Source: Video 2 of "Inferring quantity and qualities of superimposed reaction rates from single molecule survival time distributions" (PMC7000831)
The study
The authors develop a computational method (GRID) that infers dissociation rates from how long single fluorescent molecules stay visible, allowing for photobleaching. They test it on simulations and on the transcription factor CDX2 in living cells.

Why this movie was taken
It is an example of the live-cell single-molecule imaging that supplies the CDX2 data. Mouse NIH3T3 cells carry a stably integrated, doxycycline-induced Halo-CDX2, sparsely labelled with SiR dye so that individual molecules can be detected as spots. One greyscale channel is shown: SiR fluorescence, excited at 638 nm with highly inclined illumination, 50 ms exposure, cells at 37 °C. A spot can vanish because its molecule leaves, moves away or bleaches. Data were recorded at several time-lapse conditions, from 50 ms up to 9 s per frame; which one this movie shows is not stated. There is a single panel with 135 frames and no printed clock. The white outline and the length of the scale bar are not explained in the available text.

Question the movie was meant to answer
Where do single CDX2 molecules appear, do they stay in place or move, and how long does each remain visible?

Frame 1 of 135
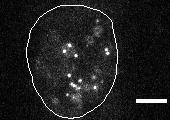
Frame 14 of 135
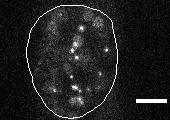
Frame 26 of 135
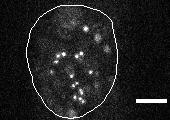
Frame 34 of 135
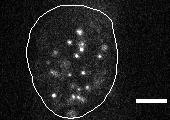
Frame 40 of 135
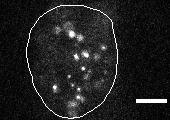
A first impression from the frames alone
A second site occupied almost throughout, with a dark gap and return near frames 66-69. A small compact CDX2 spot recurs at nearly the same place, allowing for slow drift, from frame 1 to frame 135. It has no clear compact spot in frames 66, 68 and 69, is faint or hazy at 73-77, and is compact again at 80-81. The summary does not list it, although its span rivals that of the below-centre site. Return to the same place after several dark frames suggests re-occupancy of one locus, a slow focal excursion or a long dye-dark state. A site used repeatedly would mean site occupancy and single-molecule residence differ here, which matters for survival-time analysis.

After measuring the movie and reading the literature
CDX2 spot vanishes, then light returns nearby
In one living nucleus, one spot of the gene-regulating protein CDX2 goes dark for about eight frames and light then returns within about a pixel, but the movie cannot tell whether this is a new molecule, the same molecule with its dye switched off, or the same molecule leaving and re-entering focus.

What cannot be settled comes first: nothing in this movie separates a new molecule from the same one, and a large focal excursion cannot be ruled out. The claim kept is narrow: one site in one movie, with one eight-frame gap and one single-frame gap.

The gap itself is real. The light of a CDX2 spot below and right of the below-centre spot falls to background within about two frames, stays there in frames 65-72, and returns at 73 as a dim spot that is fully bright only by about frame 90. The first reader gave a shorter gap and missed a clean dark frame at 105.

Is it the same place? Relative to the below-centre spot, the position changes 0.6 px across the gap, less than the typical 1.2 px this pair drifts in 20 uninterrupted frames. Across frame 105 the change is larger, 1.5 px. The pair also separates by 3-4 px over the movie. The result fits one locus to about 1 px, but not a proven fixed site from frame 1 to 135.

Is it defocus? Two nearby spots kept most of their light in the gap. Injecting the lost light back as a blur shows that a blur up to about 3 px would probably have been noticed; a wider one would not. The hazy return and a hazy neighbour leave this rival at 30%.

Is it coincidence? Counting any spot, returns within 2.5 px after 6-12 frames are 5/19 against 21% at displaced positions, which is chance and counts against a general re-use of sites. My long-track test did not detect this gap, so it is weak. A lasting newcomer is rarer: 14 of 5,494 empty, non-independent positions became occupied in at least 60% of frames 75-104, and none in 90%, against 100% here. No other position that emptied in this gap (0 of 17, few independent spots) became occupied again.

Re-occupancy, a dye-dark state and a focal excursion remain about equally likely. Short two-frame returns are common (16/50 against 3%), as blinking or missed detection would give. The only other movie holds no clean repeat, 0 of 1.

The source paper pools survival times and shows no individual sites or gaps in Figure 3 or Supplementary Figures 2-4. Its authors' TrackIt paper re-analysed these data and bridges one-frame gaps; successive arrivals in local clusters are known for Sox2. What is left is one unexplained gap, of low interest without raw, timed, two-colour data.

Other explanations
1. Axial excursion of the same molecule with its chromatin (30%). Injection test: conserved light as a blur of sigma 2 px would raise gap contrast from -11 to 45, and of sigma 3 px from -15 to 7 (frame s.d. 3-5), so blur up to about 3 px would probably have been seen. At sigma 4-5 px the change is only 7-12 units on a baseline that is itself uncertain, so a large excursion is NOT excluded. For: dim, slightly hazy return at 73-77; a neighbour near (83,101) is hazy in 69-73. Against: loss in about two frames; P and Q stay bright and compact in the gap.
2. Coincidental neighbour (10%). For: any-spot returns within 2.5 px at 6-12 frames are 5/19 (26%) vs 21% at displaced positions, i.e. chance; long-track matches at 5-12 frames 1/38 vs 0.52 expected. Against: a new long-lived spot is rarer: of 5,494 displaced pixel positions empty in 66-71, 14 were occupied in 60% or more, and 0 in 90% or more, of frames 75-104; R was occupied in 100%. That comparison favours R, because positions are not independent and move along R's own path.
3. Display or splice artefact (<2%): frame differences show no duplicate or jump.

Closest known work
Nearest: PMC8096815 (TrackIt, opened), which re-analyses this same CDX2 data set (cycles 0.05, 1, 5, 9 s) and bridges one-frame gaps for blinking and intensity fluctuation. Same: gaps in these data. Differs: it would join the gap at 105 but not the eight-frame one, and shows no single site. It gives 0.0025 spots per pixel as the highest density at which rates were well inferred; this movie has about 0.0029 by my own detector (about 19 per 6,584 px), not necessarily comparable. Left as new: only one unexplained eight-frame gap and return.
PMC4381973 (Sox2 enhancer clusters, opened): successive arrivals within local clusters, blinking considered; other factor, 3D statistics.
PMC4507003 (TetR array, opened): hopping and reattachment to the same or a close site; much shorter scale.
PMC9090491 (SRF hot spots, opened): clusters of long-bound molecules, gap frames 0 or 1.
PMC9132037 (Si-rhodamines, opened): SiR family has a nonfluorescent spirolactone form; no single-molecule blinking passage found.

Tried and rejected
A check return test was contaminated by the white outline; discarded, repeated with a mask. A check tracker misread merges (e.g. 5, 10, 11, 31). A check long-track test failed its positive control: it found the frame-105 gap but not R's own eight-frame gap, because R merges with a neighbour at 64; its low count of 5-12 frame returns is therefore weak evidence, and a check was run for R directly. Integrated light in a check is unreliable before frame 84 (neighbours make it negative). My earlier statement that no conserved defocused light lay within 6 px was too strong: the injection test limits it to blur up to about 3 px. My earlier use of P dimming at 73-100 is withdrawn: P light is only modestly lower (102-123 vs 135). Intensity step-counting rejected (clipping); conversion to seconds rejected (interval not stated).

